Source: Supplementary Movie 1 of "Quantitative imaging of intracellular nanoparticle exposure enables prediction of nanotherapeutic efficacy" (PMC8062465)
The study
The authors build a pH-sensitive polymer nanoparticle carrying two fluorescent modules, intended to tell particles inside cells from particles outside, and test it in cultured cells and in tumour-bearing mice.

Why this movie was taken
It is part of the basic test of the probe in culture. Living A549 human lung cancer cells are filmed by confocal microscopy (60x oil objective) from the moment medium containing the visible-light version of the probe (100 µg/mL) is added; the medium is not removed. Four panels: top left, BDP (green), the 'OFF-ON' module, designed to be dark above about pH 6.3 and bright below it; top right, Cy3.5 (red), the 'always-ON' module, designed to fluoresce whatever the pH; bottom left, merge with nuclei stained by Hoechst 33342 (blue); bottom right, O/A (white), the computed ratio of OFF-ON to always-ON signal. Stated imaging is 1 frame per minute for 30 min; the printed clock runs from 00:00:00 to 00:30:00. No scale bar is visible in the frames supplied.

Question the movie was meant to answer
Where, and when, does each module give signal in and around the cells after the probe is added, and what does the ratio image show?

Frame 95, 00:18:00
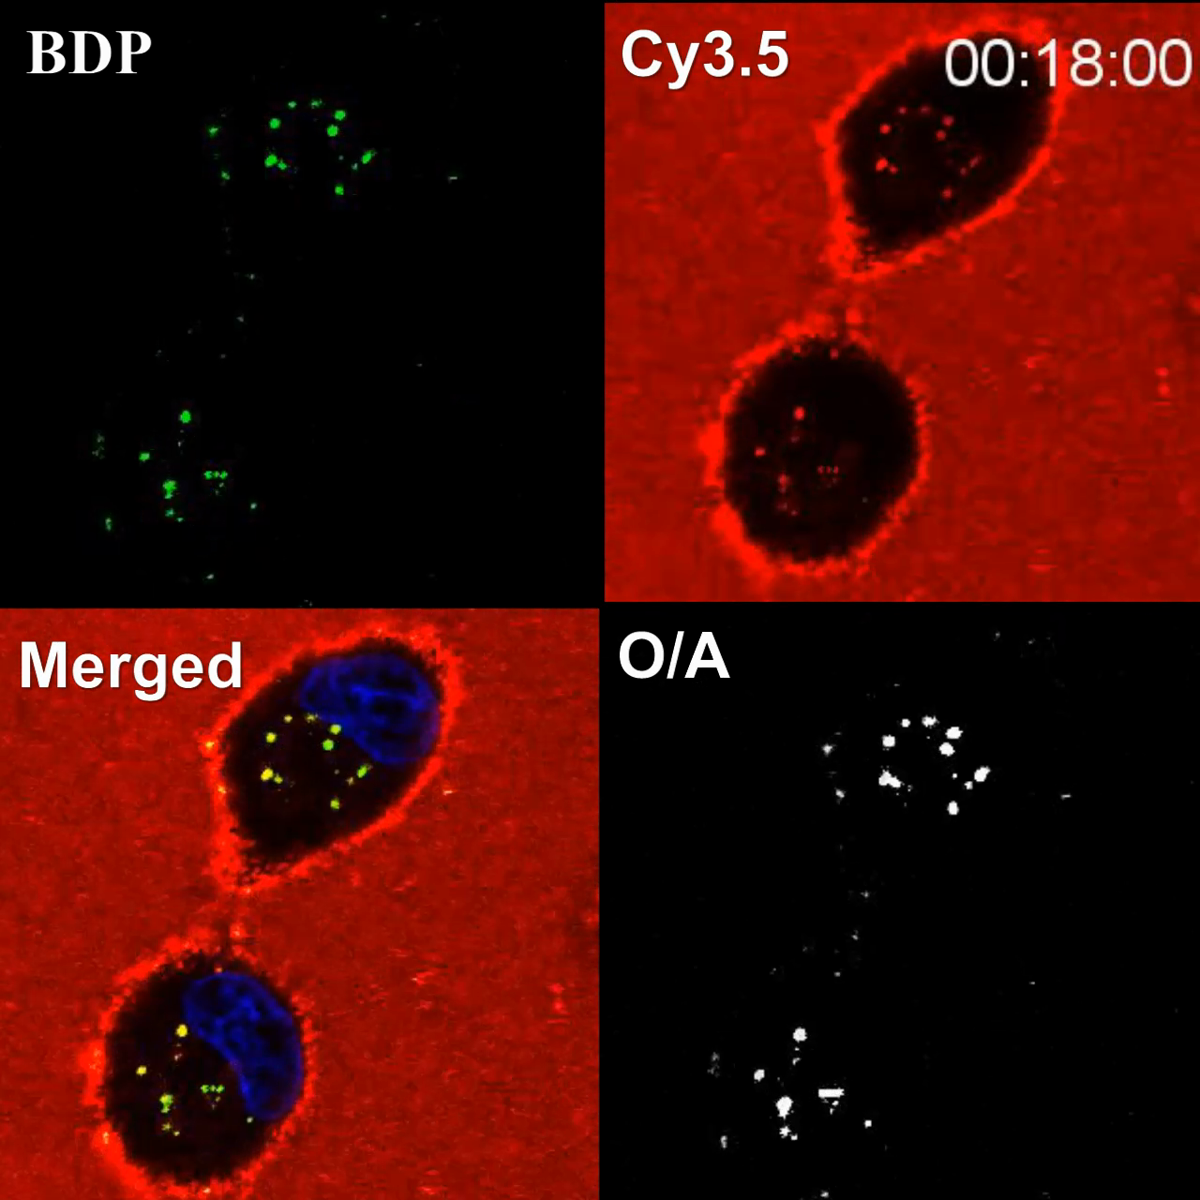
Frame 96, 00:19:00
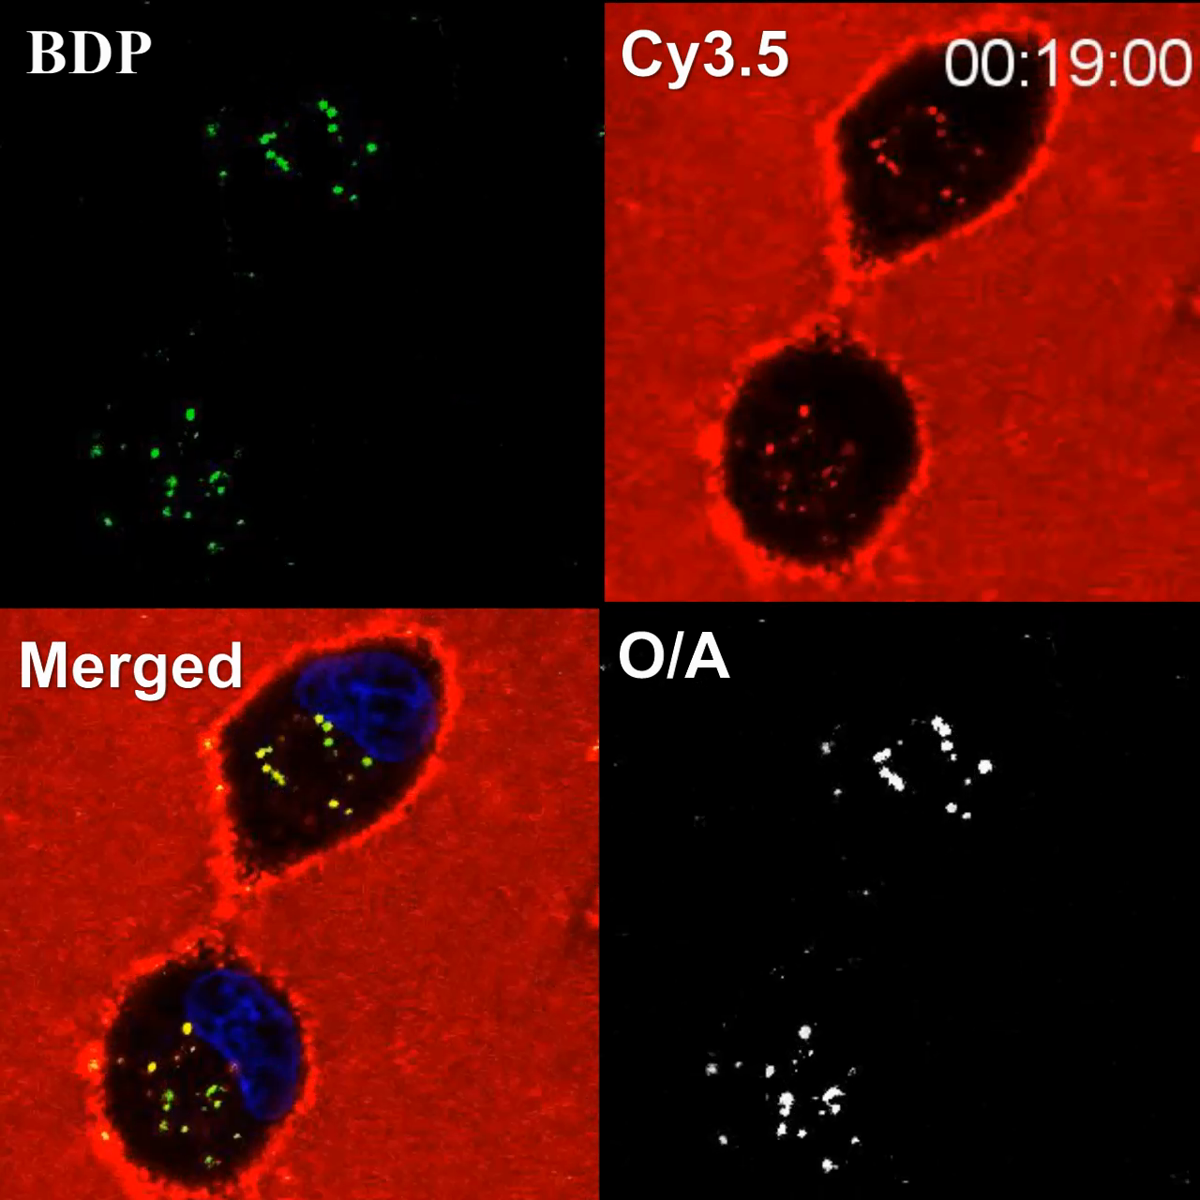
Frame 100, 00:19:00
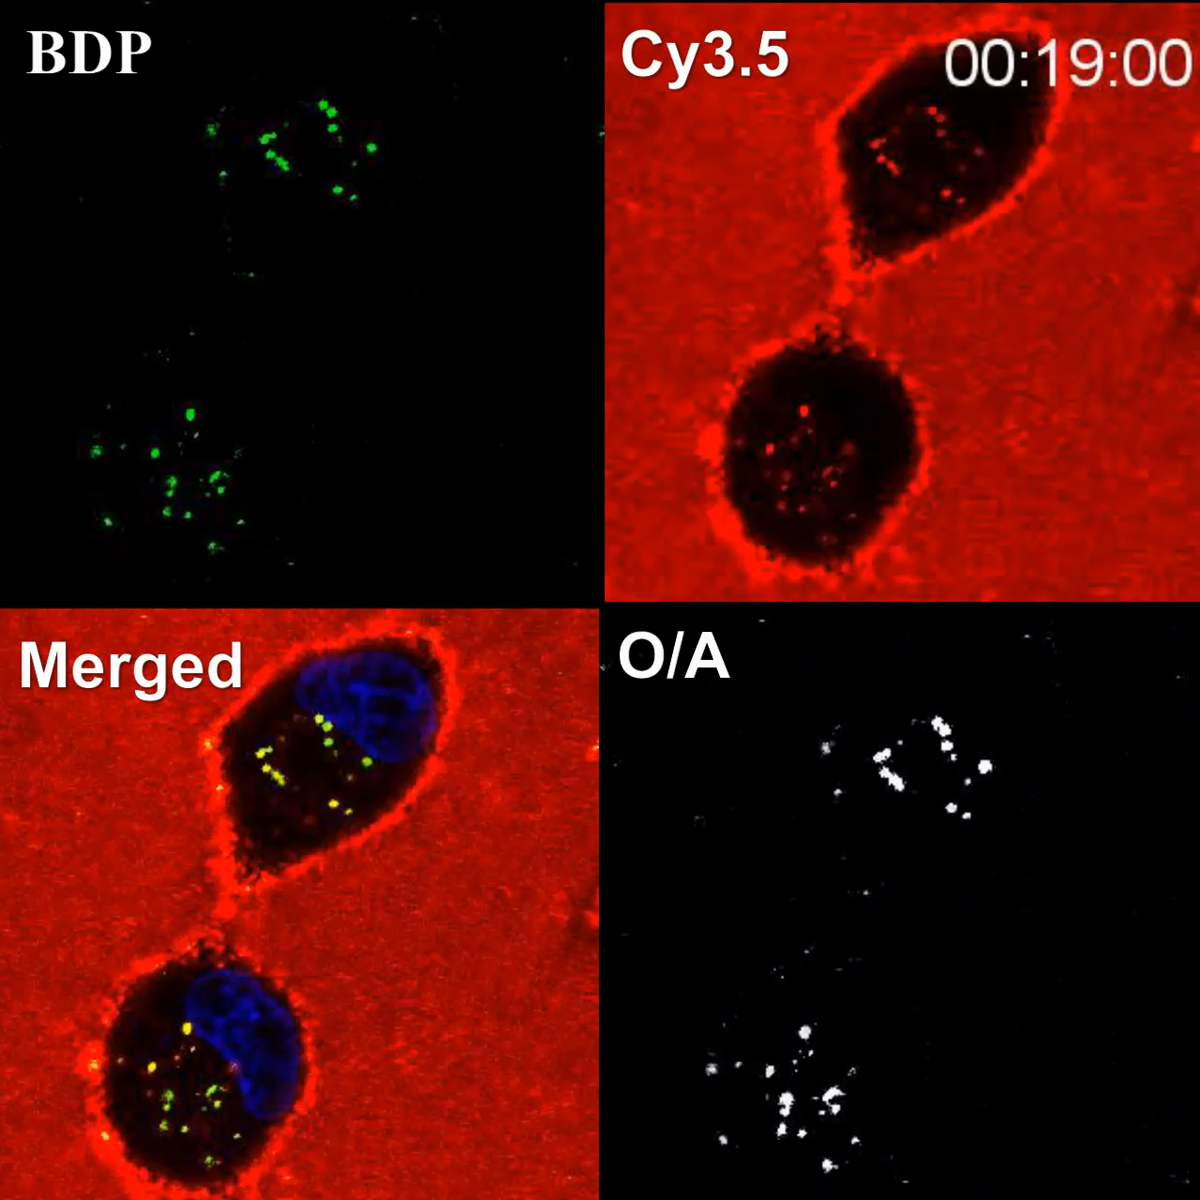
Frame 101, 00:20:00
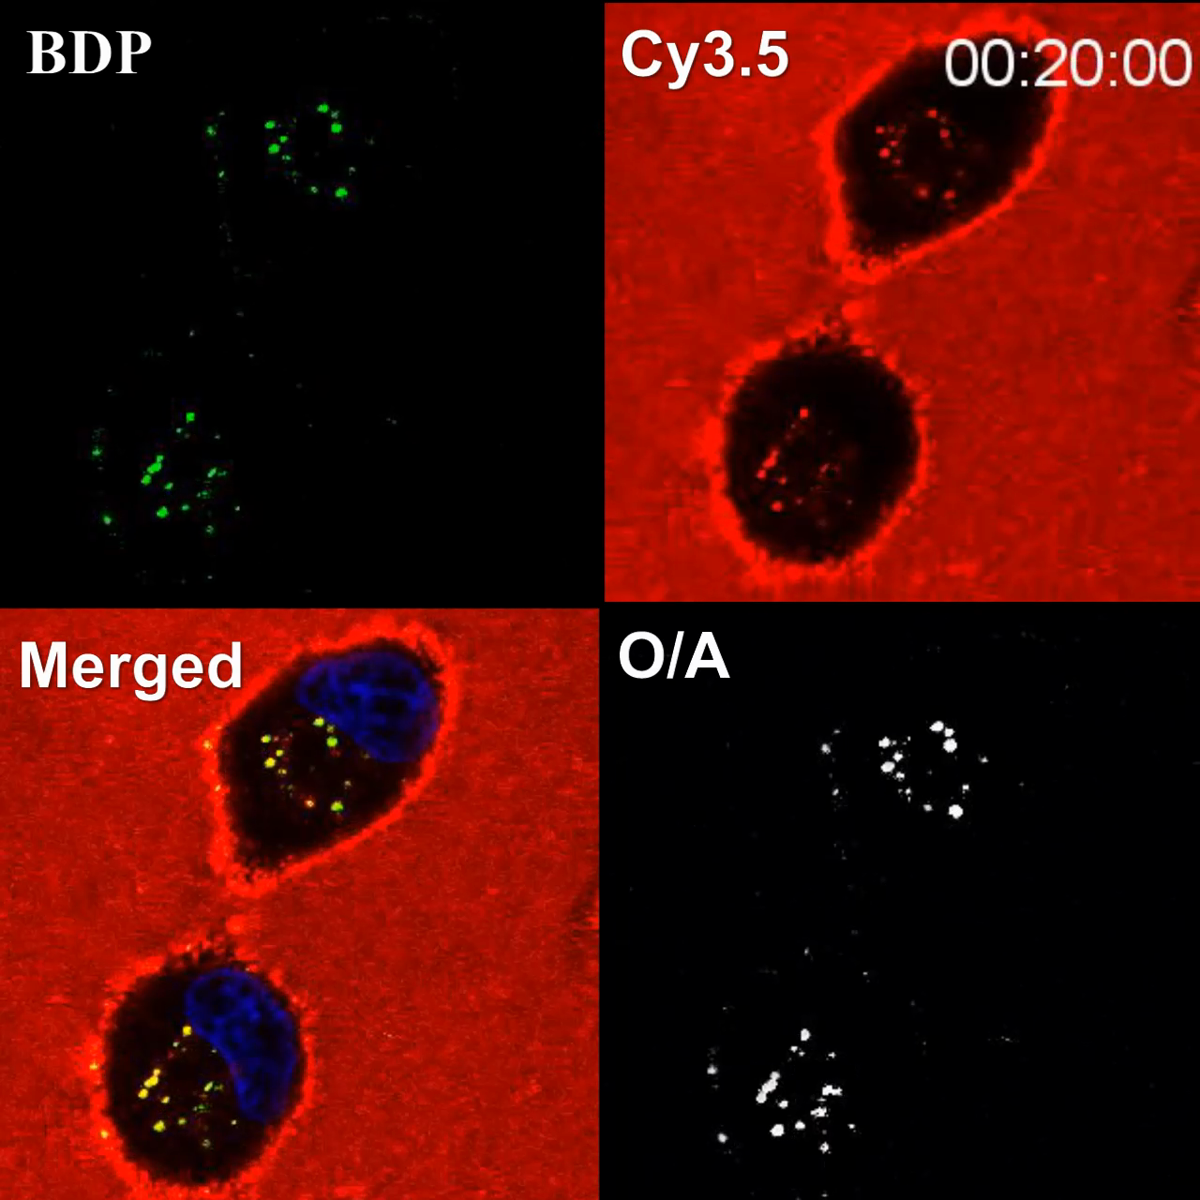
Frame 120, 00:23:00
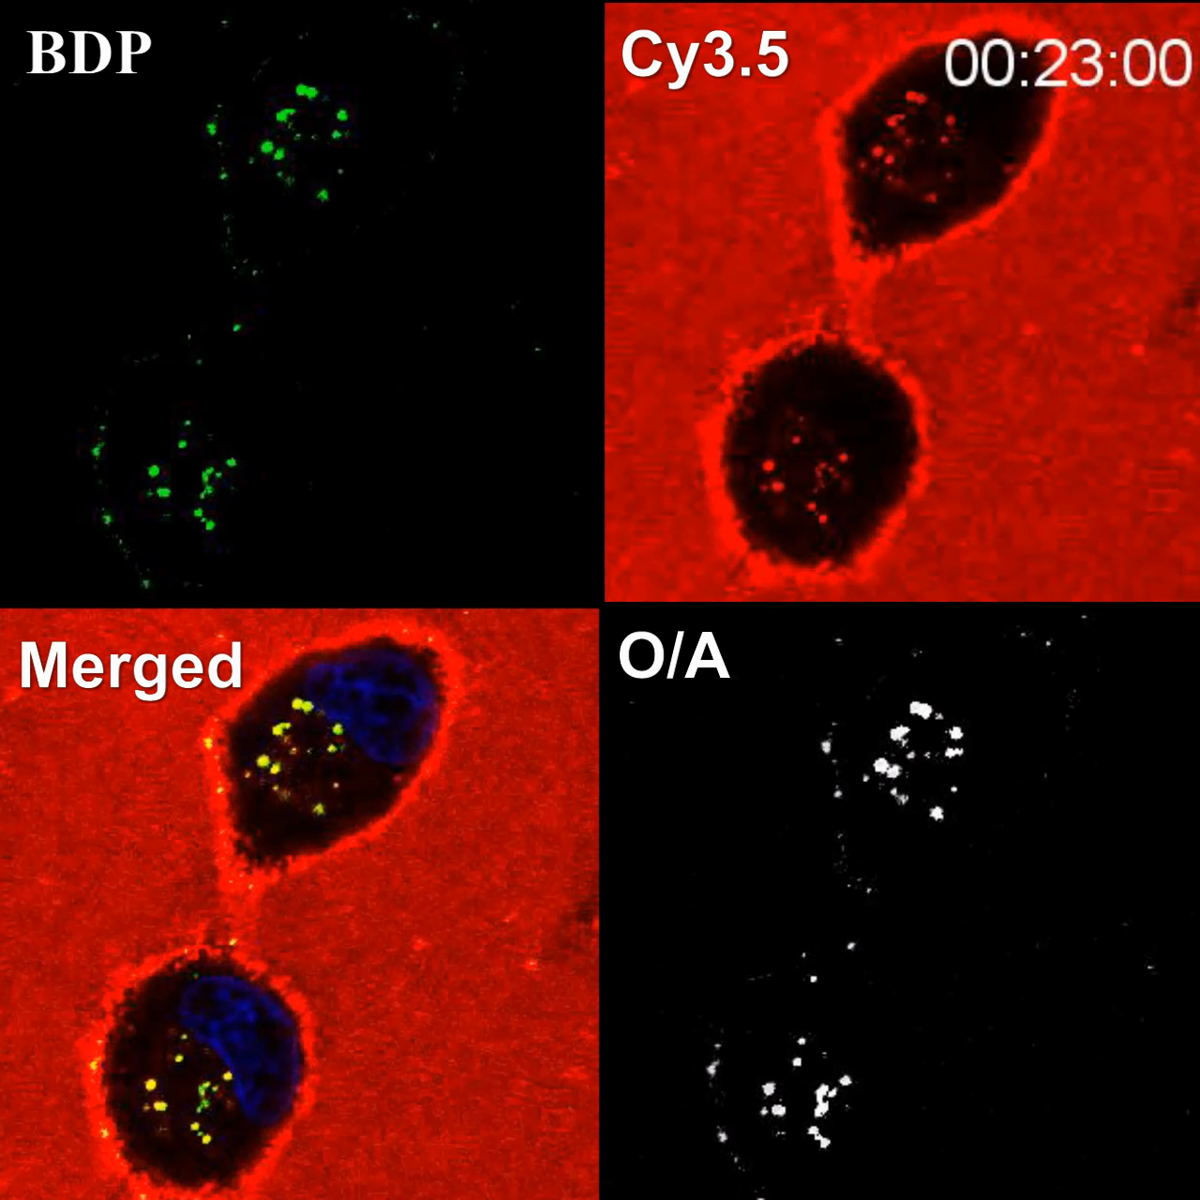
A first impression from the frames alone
BDP switches on along one side of both cell surfaces, late and at about the same time. Seen: faint BDP beads appear on the edge away from the nucleus at about 18-20 min, strengthen at 24 min, and form a near-continuous beaded line on the upper cell and an arc on the lower cell by 25-30 min. Cy3.5 coats most of the whole margin, so probe amount alone does not predict BDP. Known: V-ATPase, NHE1, monocarboxylate transporters and carbonic anhydrases can acidify the pericellular space, and in some migrating tumour cells this is polarised toward the leading edge. Inference: a polarised acidic surface niche, recycling or lysosomal exocytosis of already activated particles onto the nearby membrane, or shallow endosomes trapped in folds. A bulk surface switch near pH 6.3 would be surprising in buffered medium. Because the active side faces the same way in both cells, a tilted section, channel bleed-through or side-dependent optics remain serious alternatives.

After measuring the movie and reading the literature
Faint green beads on one cell side
In both of two filmed cells covered with a pH-sensing particle, a faint beaded green line grows along the left edge; it is probably particles just taken up beneath the membrane or a dense surface coat leaking a little signal, and the movie cannot tell which.

None of the deciding tests has been done on these cells: no z-stack with a membrane dye, no surface quench, no endocytosis block in A549, and only two cells. What follows on cause is inference.

Seen: when A549 cells sit in medium full of the two-colour particle, both gain a thick red coat, and a thin beaded green line grows on the left edge of 2 of 2 cells. Rim BDP reaches about 7 grey units on the left by 30 min and never exceeds 0.5 on the right. Its direction is 184 and 198 degrees, image-left and away from both nuclei. It remains in the movie's O/A panel.

The description needs narrowing. In 1 of 2 cells, beads are there in the first minutes, and the later rise is a ramp. Beads are smaller and dimmer than endosomes and lie within the coat. They are static in the lower cell only. Coat density partly predicts them: 5 of 8 uncorrected tests reach the permutation floor and three do not. Yet at equal displayed Cy3.5, the left rim is 8 and 26 times brighter in BDP. Saturation of Cy3.5 means a thicker left coat cannot be excluded.

Two ordinary causes fit about equally. Shallow early endosomes (43%) are favoured by Movie 2: with an almost unsaturated coat, red falls from 111 to 64 while green on it rises from 0.45 to 15.6, with peripheral beads in 4 of 4 cells. Dynasore visibly lowers O/A puncta in 4T1. Residual signal from the coat (37%) is favoured by early and static beads and by a faint OFF-ON rim at 0 min in the authors' A549 pulse-chase, but saturated clumps in the medium carry almost no BDP and Movie 2 goes the other way. Optics, tilt or focus change (10%) remain: both cells face the same way and nuclear signal drifts, although Movie 2 shows no image-left preference in 4 of 4 cells.

A polarised acid surface (4%) is untested. Bulk-exposed membrane would need pH below about 6.3; pH differences are known on other cells.

The source paper reports peripheral puncta as early endosomes and says surface particles are wiped out by the ratio. The one-sided line is not mentioned, and its other A549 pair lacks it in 2 of 2 cells. What is left is a caution: in these two coated cells, O/A counts rim signal whose side of the membrane is unresolved.

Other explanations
1. Residual BDP from a dense, growing coat (incomplete quenching or slight crosstalk) crossing the display floor, about 37%. For: position in the coat, static beads in 1 of 2 cells, early beads in 1 of 2, partial match with coat density, and a faint OFF-ON rim at 0 min in the authors' A549 pulse-chase, mostly absent from their O/A. Against: right rim 8 and 26 times dimmer at equal displayed Cy3.5 (saturation may hide a thicker left coat); saturated clumps in medium have almost no BDP (0.1, only 201 px); Movie 2's coat falls while BDP rises.
2. Side-dependent optics, tilted edge or focus change, about 10%. For: both active sides face image-left; nuclear blue falls and outlines shrink. Against: endosomes are detected across both cells; Movie 2 does not favour image-left in 4 of 4 cells, though acquired separately.
3. Recycling or lysosomal release of activated particles, about 5%. For: the rise follows endosome filling. Against: no arriving vesicle shown; re-quenching at neutral pH expected (inference).
4. Polarised acidic surface niche, about 4%. For: subcellular extracellular pH differences exist in other cells. Against: O/A is near 0 above pH 6.4; no test here; direction not separable from image side with n=2.
Remaining 1%: other.

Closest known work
PMC8062465 (opened, source) is nearest: same probe, peripheral OFF-ON puncta reported and plotted. Left as new: only a one-sided line on heavily coated edges of 2 cells that survives in the movie's O/A.
PMC6898398 (opened, passages): nanopipette maps show heterogeneous extracellular pH on single cells (about 0.7 units lower in a group of MCF7, about 0.2 in a group of A375M); same idea of subcellular acidity, different cells and method, no particle activation.
PMC5727509 (opened, passages): ratiometric surface-pH imaging on KATO III cells; the direct measurement missing here.
Search openings only: PMC9576788 (NHE1 at the leading edge), PMC5703614 (V-ATPase vesicles near leading edge), PMC6842528 (NHE1, melanoma), PMC4222452 (nanoparticle endocytosis in A549).

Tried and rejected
My first equal-Cy3.5 comparison used the Cy3.5 panel, where the clock overlaps the upper cell's right rim, and a label mask that gave a false peak at 120-150 deg. On the merged red channel with labels masked, the asymmetry held. Panel registration is approximate (pcc error 0.2-0.7), so fine radial offsets were not interpreted; Movie 2's BDP outside one process is absent from its merged panel. The first Movie 2 midline split used broken outlines; it was replaced by soma boxes, still limited by cell movement. I first ranked residual coat signal highest; the unsaturated Movie 2 test and the dynasore figure moved it slightly below shallow endosomes. Searches found no direct match.

